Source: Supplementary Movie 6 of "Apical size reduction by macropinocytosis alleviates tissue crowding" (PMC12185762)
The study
The authors film the surface epithelium of developing Xenopus embryos and ectodermal tissue cultured from them, and ask how crowding and tension relate to macropinocytosis, the uptake of outside fluid and membrane into large vesicles through circular actin ruffles on the cell surface.

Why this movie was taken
It is one half of a comparison between two cultures of the same tissue. Ectoderm is cut from stage 10 embryos expressing Lifeact-FP, then either plated on fibronectin-coated glass to spread as a 2D explant (filmed separately) or left to round up as a 3D organoid, shown here. Organoids were imaged when sibling embryos reached stage 34. No drug is mentioned. Single panel, confocal, greyscale: Lifeact labels filamentous actin. The printed clock runs from 0.0 to 33.0 min over 23 frames, about 1.5 min per frame if evenly spaced; the caption instead says 0.5 min. No scale bar is visible in the frames shown.

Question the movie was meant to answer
What does actin do at the surface of organoid cells over time, and do circular actin ruffles occur there, where and how often?

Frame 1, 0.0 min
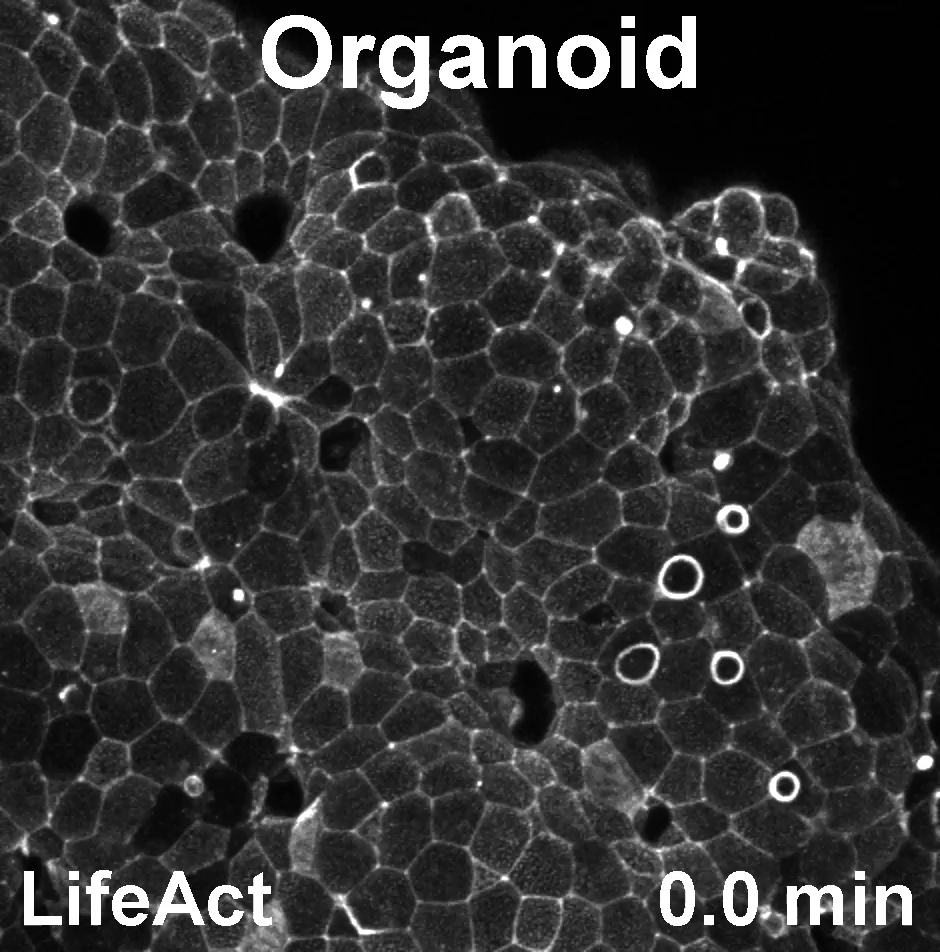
The organoid is a ball of embryonic ectoderm that has rounded up without a substrate, its surface cells sealed into an epithelium. Lifeact shows the two actin systems that matter here: the junctional cortex, which links neighbours and carries tension, and the finer apical cortex beneath each free surface. In other cells, Ras, PI3K and Rac signalling drives Arp2/3-branched actin into a circular ruffle whose rim closes over fluid and membrane to make a macropinosome. For a crowded epithelium, this would be one way to remove apical membrane. The movie asks whether such ruffles arise here, and how often.

The sheet is continuous but uneven at the outset, with closely packed polygonal cells of widely varying apical area. Ruffling already appears to be under way: several cells carry intense, smooth actin rings much brighter than their junctions, most clustered on one flank of the organoid. The rings' different diameters, alongside compact bright spots, could be stages of closure, but one frame cannot give direction, and some spots may be debris or rounded cell fragments. Elsewhere, junctions converge on a bright focus, suggesting local contraction or a cell being lost. Dark cell-sized patches may be weakly expressing cells or pits out of focus.

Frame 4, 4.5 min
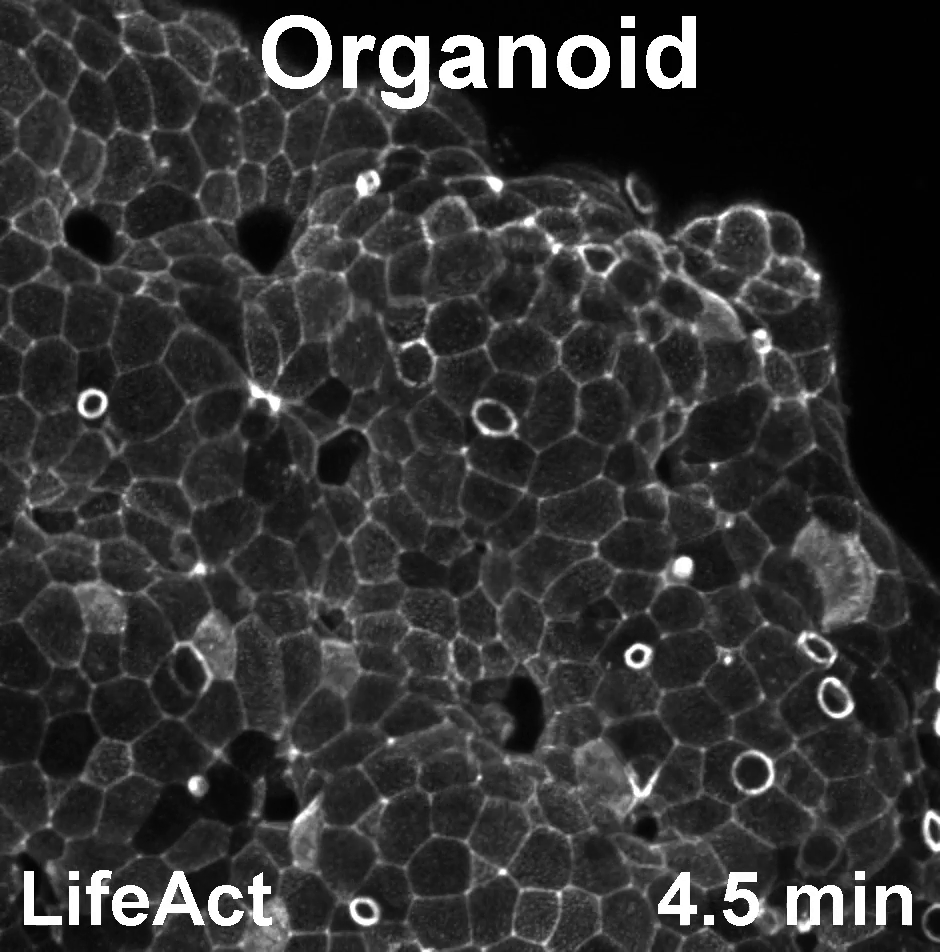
Surface cells are repeatedly forming and closing circular actin ruffles, and the direction is now clear: inward. On the busy flank, every ring present at the start has shrunk. Three have collapsed through a solid spot to a faint dot or nothing, another is now a spot and the last a small ring. Ring to spot therefore took 1.5 to 4.5 min here, a minimum because these rings were already under way. Many of the earlier spots were probably late ruffles rather than debris.

New ruffles start wide. Cell edges light up, then within one or two frames a ring stands inside the outline, as if branched actin assembles near the junctions and sweeps inward, dismantling behind. Each closing cell keeps its own junctional outline and its place between its neighbours, which argues against extrusion. Closure probably seals off a macropinosome, though without a fluid or membrane marker uptake is inferred. Rings also appear well beyond the flank, asynchronously, so cells probably trigger individually. The bright junctional focus persists, unlike a ruffle, fitting sustained contraction.

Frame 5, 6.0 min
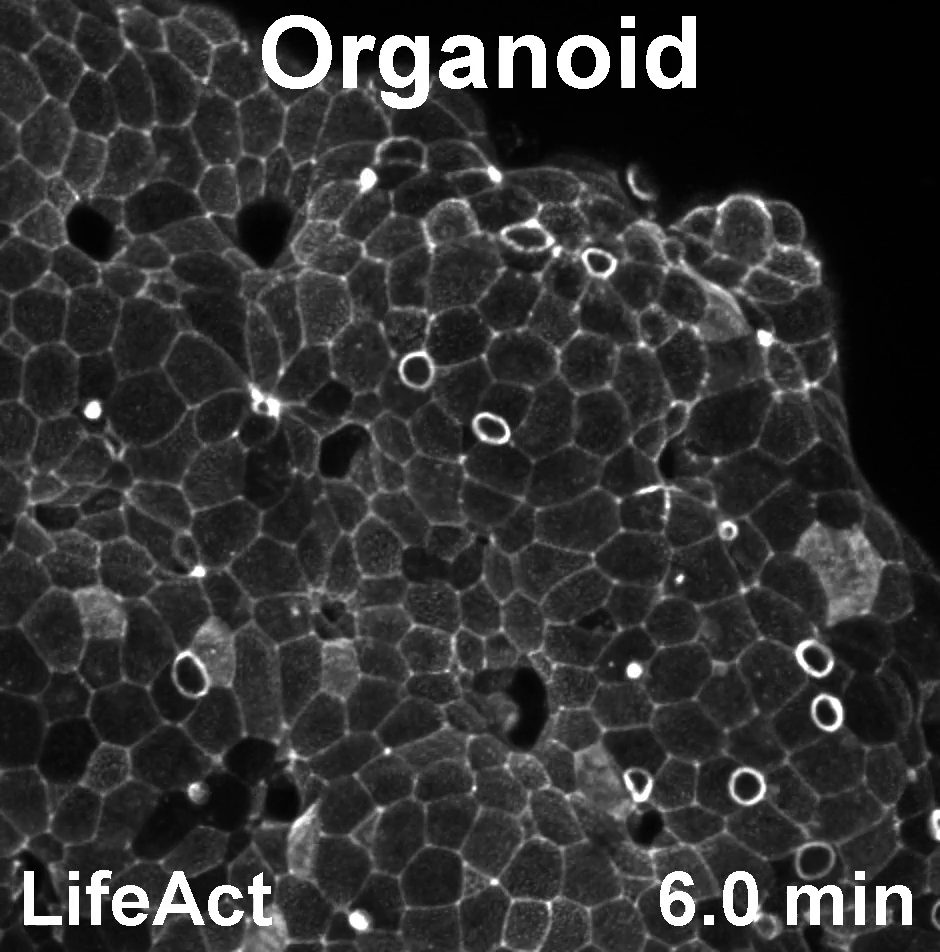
Individual surface cells are running the ruffle cycle on their own schedules, so assembly and closure occur side by side. Five rings, including those deep in the sheet, have each collapsed into a solid spot, consistent with the rim meeting over a probable macropinosome, while two older spots have shrunk or vanished as their actin disassembles. The wider rings contracted only modestly.

This interval also refines the earlier note that new ruffles start wide: some begin as an open arc in one corner of a cell. A bright V along two edges beside the dark pit is now a small teardrop ring, its missing side built across the apical surface rather than along a junction. An incomplete crescent beside a brightly expressing cell has likewise become a full ring. Branched actin is probably nucleated near junctions, then spreads around the rim until it joins. New bright edges meeting at another vertex may be the next start. The cells whose rings closed are still present in the sheet, so closure is not removing them.

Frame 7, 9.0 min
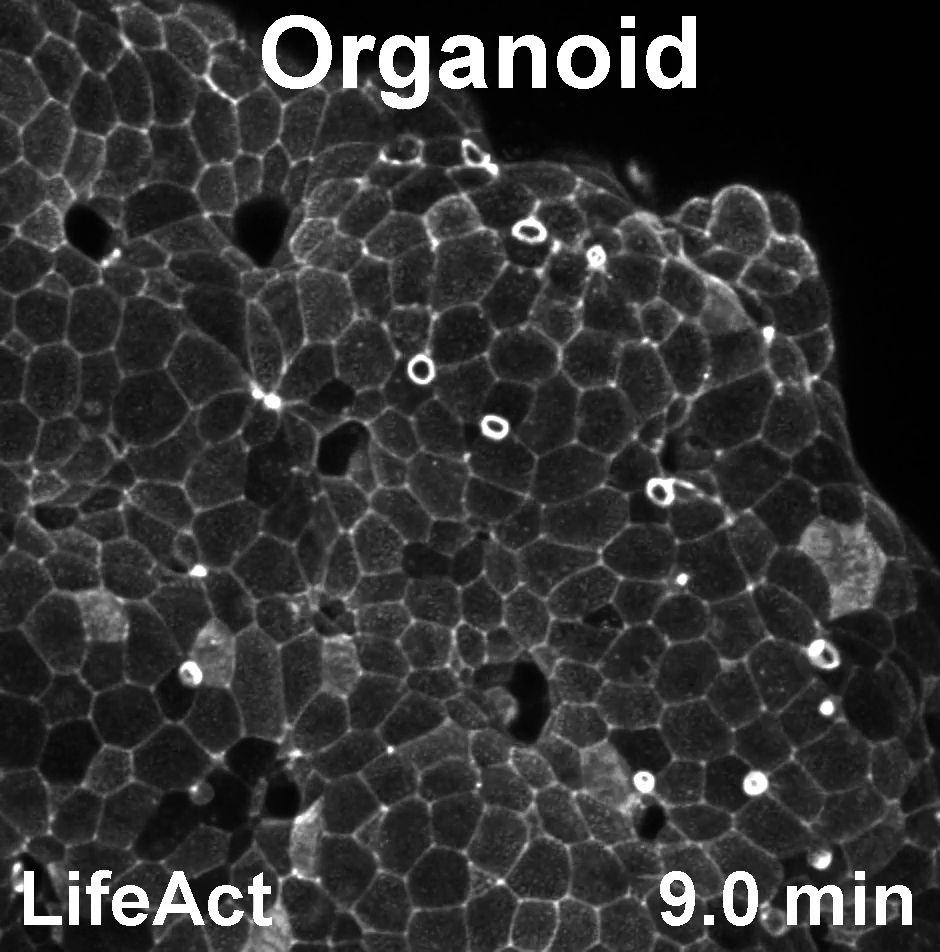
The wave of ruffles seen earlier is now mostly closing. Rims thicken as they shrink, so actin is probably being compacted, or still polymerising, while the circumference falls; Lifeact alone cannot say whether myosin helps. On the busy flank, one ring has become a solid spot, another has only a pinhole left, and an older spot has dispersed. The two rings in the middle of the sheet shrank much less, so closure rate varies between cells. The ring beside the brightly expressing cell contracted modestly, then nearly shut within 1.5 min.

The bright edges at a vertex did become a ruffle: a ring formed in that corner within 1.5 min and tightened, still tethered to an actin-rich junction, supporting nucleation near junctions. Nearby, a fading spot gave way to a faint small ring, then a bright spot, suggesting a second ruffle at the same site. Few wide rings have replaced those closing. Surrounding cell outlines persist, again arguing against extrusion.

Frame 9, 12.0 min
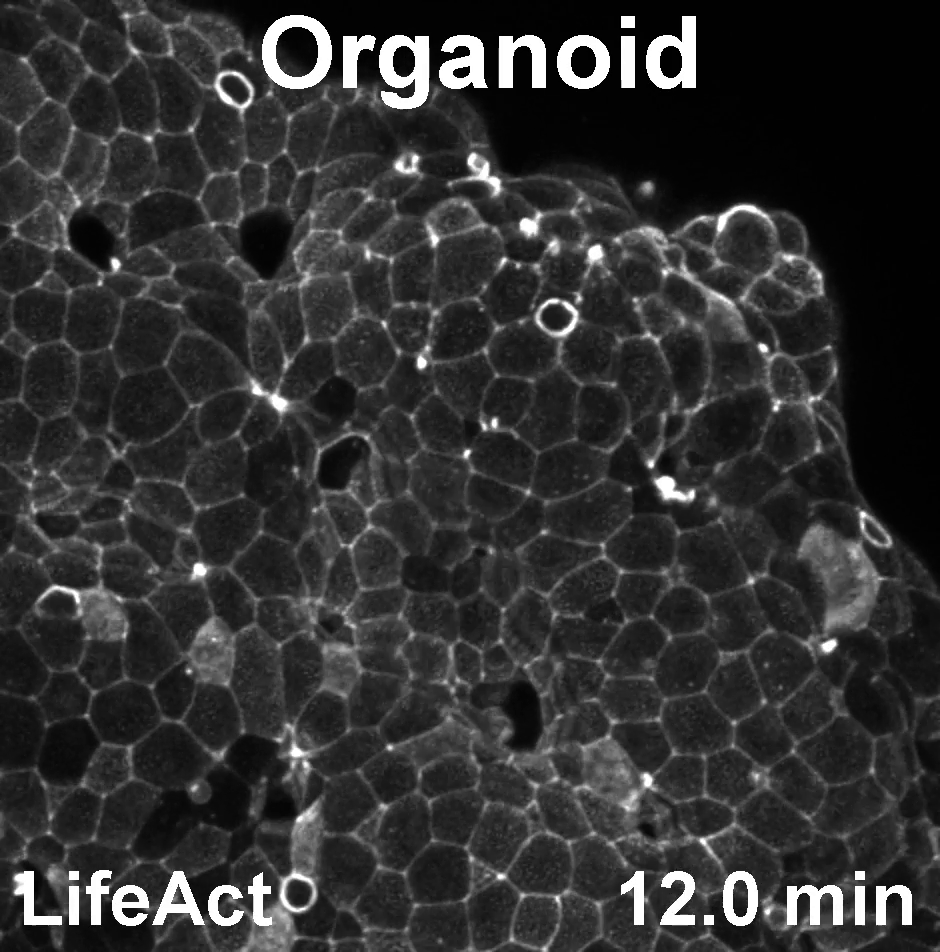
A new round of ruffles is starting in other cells as the previous one finishes, so the lull at 9 min was brief and ruffling continues across the sheet. The two mid-sheet rings that had lagged both closed, one within 1.5 min and the other by 12.0 min, and several older spots have nearly dispersed as their actin disassembles. The cell beside the brightly expressing one has lost apical surface along with its ruffle: its outline now encloses about 30% less area than at 1.5 min, as expected if closure removes apical membrane. Its remaining apical cortex, which had dimmed as the ring tightened, is regaining Lifeact.

About five cells, widely scattered, have built new rings or arcs. One small cell shows assembly clearly: a thin polygonal band around most of its outline became a brighter, thicker, rounder ring within 1.5 min, with little loss of diameter. Actin probably builds up around the rim first and closes later. One ring at the organoid's margin looks narrow, probably because the surface is seen obliquely.

The actin-rich junction tethering the earlier vertex ruffle was itself the start of a second one: it opened into a narrow loop, then both collapsed into an irregular clump. That supports initiation at junctions and repeated ruffling at one site.

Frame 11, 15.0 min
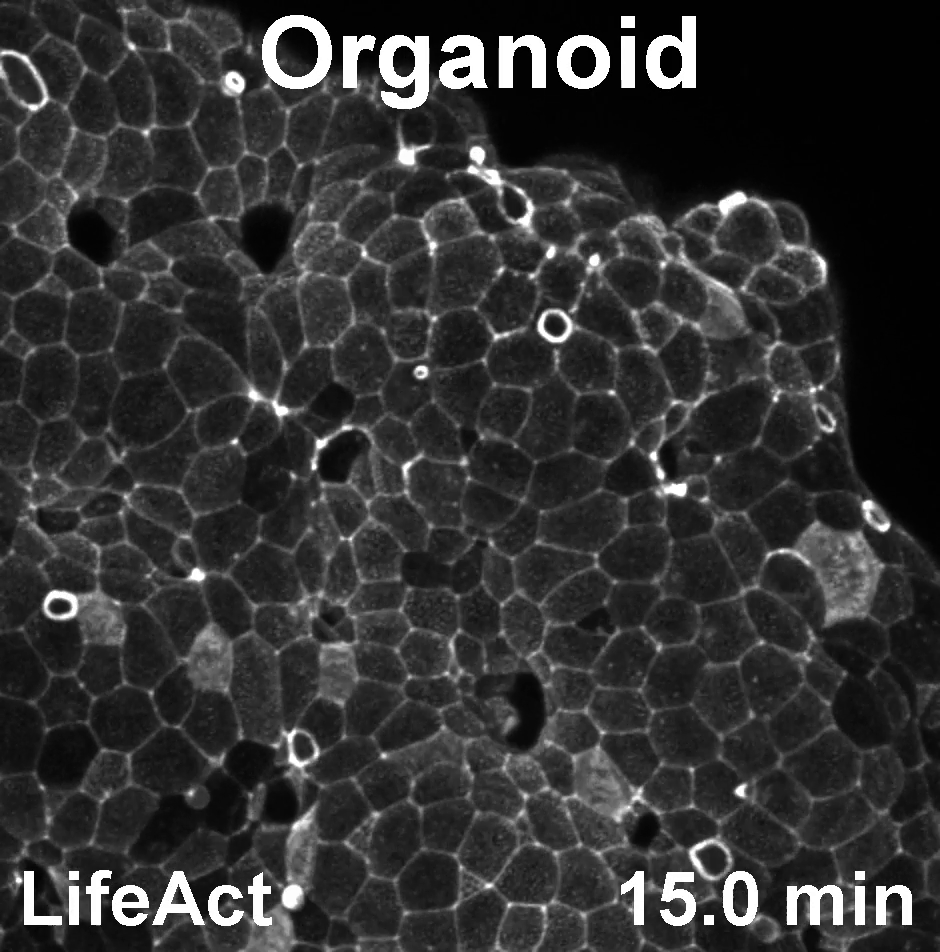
Ruffle initiation now outpaces closure, and its order is clearest toward the lower right of the sheet: one slightly brightened junction became an open V within 1.5 min, then a complete ring by 15.0 min. A star-like junctional focus likewise opened into a loop, then a ring, so some bright foci are starting sites rather than closed ruffles. Both fit local actin nucleation at junctions that spreads until the rim joins. Wide rings also appeared at the sheet's far edge and near the upper margin, the latter in a cell next to one whose ruffle spot had just broken up. The flank that was busiest at the start is now nearly quiet. New arcs beside a strongly expressing cell and around a pit may be the next starts.

Closure is still cell-specific. One ring collapsed to a spot in 3 min and another to a pinhole, while a mid-sheet ring thickened but shrank modestly. On the protruding lobe, a broad arc compacted into a short block, probably a ruffle seen side-on.

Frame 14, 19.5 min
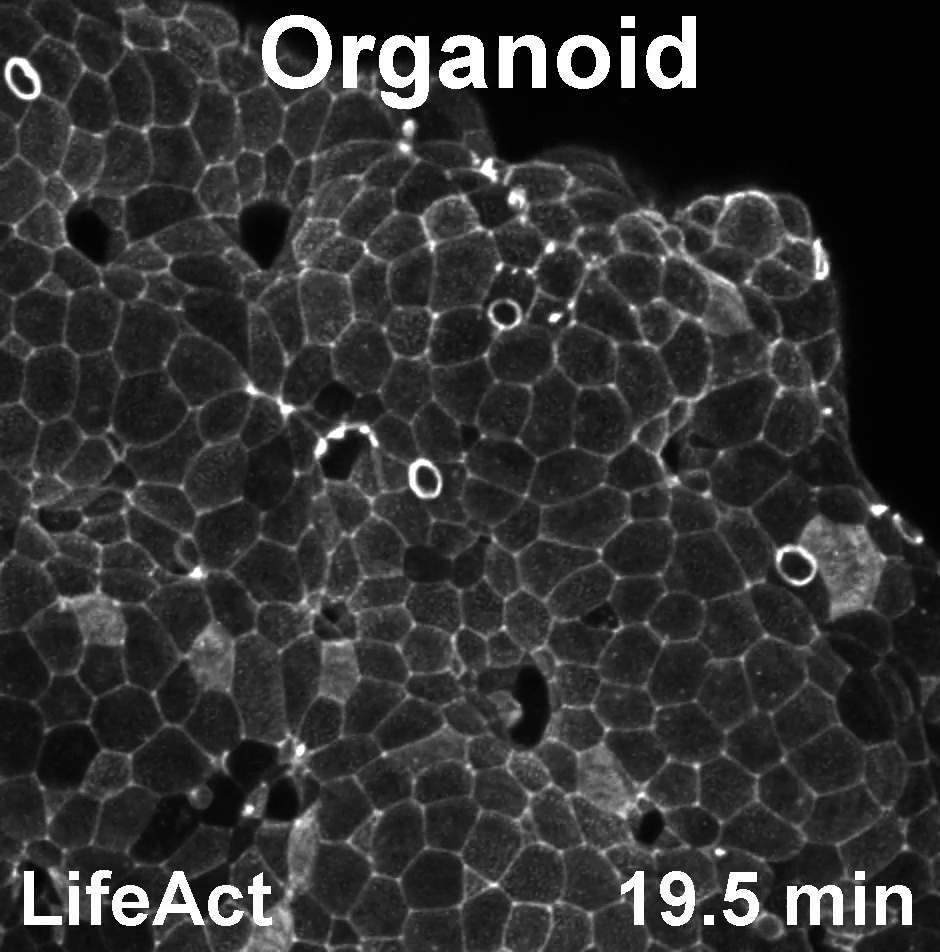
Closure now outpaces initiation, and in the mid-sheet ring closing has two phases: a slow tightening, then an abrupt collapse. The area inside its outer edge fell by only about 17% from 15.0 to 16.5 min, then the ring was a solid spot at 18.0 and had broken into faint remnants by 19.5. Rings in three other, well-separated cells also became spots by 18.0 min and largely dispersed afterwards. The rim therefore probably meets rapidly, perhaps sealing a macropinosome, and its actin is disassembled within about 1.5 min.

New ruffles continue, though fewer. Near the pit, a bright arc in a mid-sheet cell became a wide ring by 16.5 min and has been tightening since. The neighbour of the collapsing mid-sheet cell brightened around its polygonal outline by 16.5 min, then drew a thin ring inward from it. It began while the ring next door was still open, so that collapse did not trigger it. The arc beside the strongly expressing cell did become a ring, and it tightened. The arc bordering the pit did not: it grew bright and beaded but stayed open, so it may be a stalled ruffle or a contractile edge instead.

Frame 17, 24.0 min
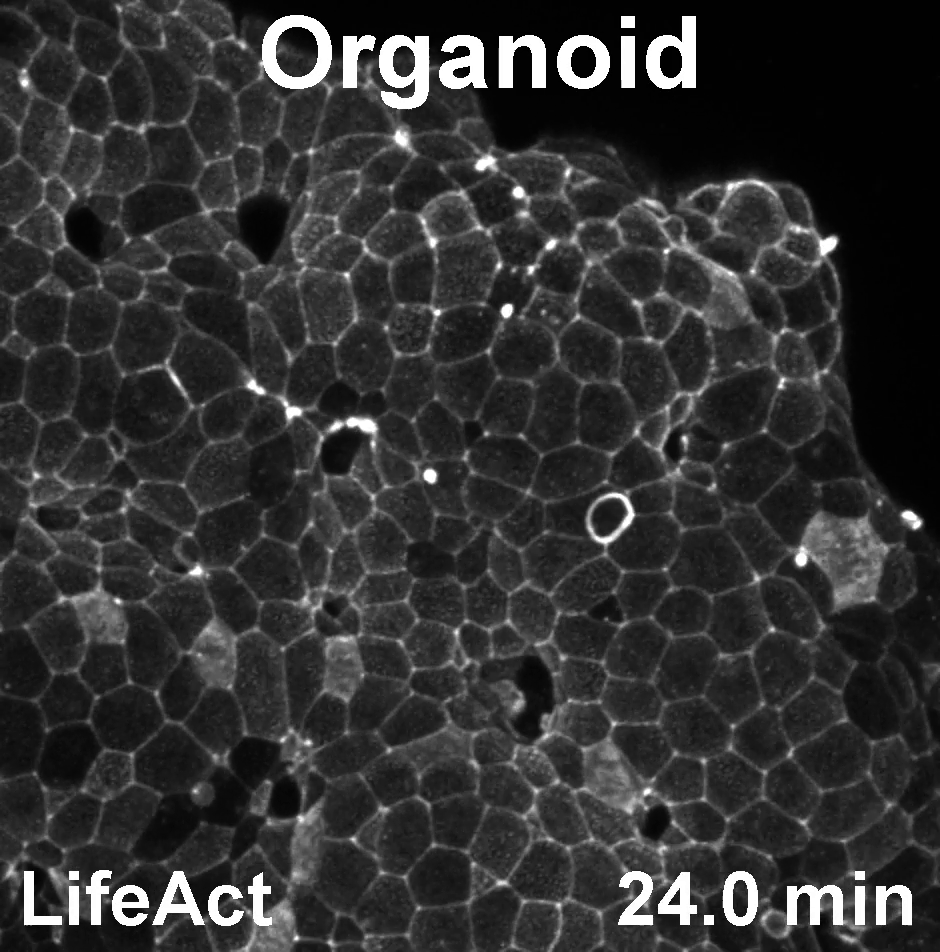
Closure dominates again: four well-separated rings, spread from mid-sheet to the margin, have shrunk to solid spots, and a fifth, already narrow at 19.5 min, closed first and has nearly dispersed. The abrupt collapse noted earlier is not universal. The neighbour ring that was thin at 19.5 min tightened fairly steadily through 21.0 and 22.5 min before its pinhole shut, and so did the ring near the pit. The pit-side cell's apical outline now encloses roughly a quarter less area than before its ruffle, so the cell stays in the sheet with less exposed surface.

The one clear new wide ruffle shows asymmetric assembly. A mid-sheet cell brightened along one side at 21.0 min, had a thin rim, strongest on that side, by 22.5, and a thick, more even ring by 24.0 with little loss of diameter. Branched actin probably spreads from one junction, then thickens before constriction. Another junction, far across the sheet, has just brightened and may be the next start.

Beside the neighbour ring, the cell whose own ruffle had collapsed at 18.0 min made a new spot by 22.5 min that dispersed by 24.0, possibly a repeat ruffle. The arc at the pit remains open, favouring a persistent contractile edge.

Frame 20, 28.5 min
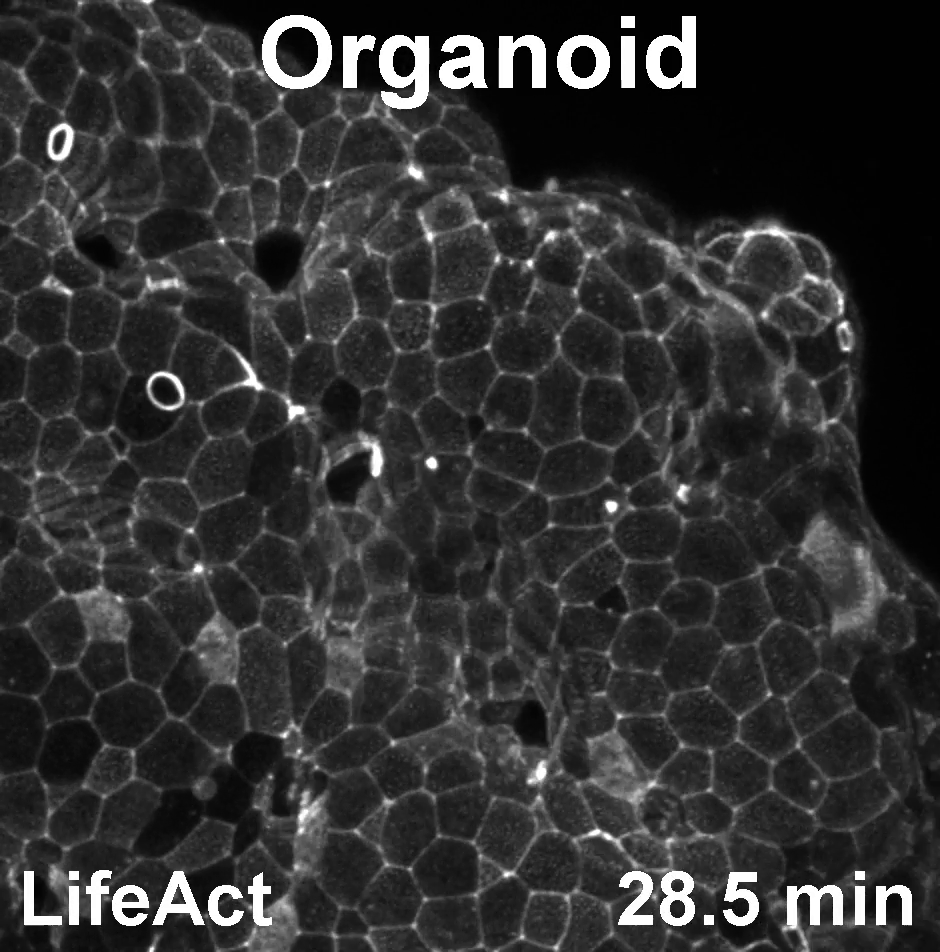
Ruffle initiation has picked up again while the earlier group clears. The brightened junction flagged at 24.0 min did become a ruffle: its cell had a thin polygonal rim by 25.5, then a rounder ring that tightened only slightly to 28.5. Another cell, toward the upper left margin, assembled a ring within 1.5 min, and it is narrowing steadily. Beside the protruding lobe, a slender side-on loop shortened and thickened.

The mid-sheet ring completes a traceable cycle: one-sided actin at 21.0, thick rim at 24.0, slight tightening at 25.5, large solid spot by 27.0, small remnant at 28.5. That is about 6 min from nucleation to closure, with fast disassembly, consistent with a macropinosome being sealed. Most spots from 24.0 have also dispersed.

The pit's arc is shorter and clumped but has never closed. Abrupt displacement and banding at 28.5 suggest the organoid moved during scanning, so its distorted junctions are not evidence of cell rearrangement.

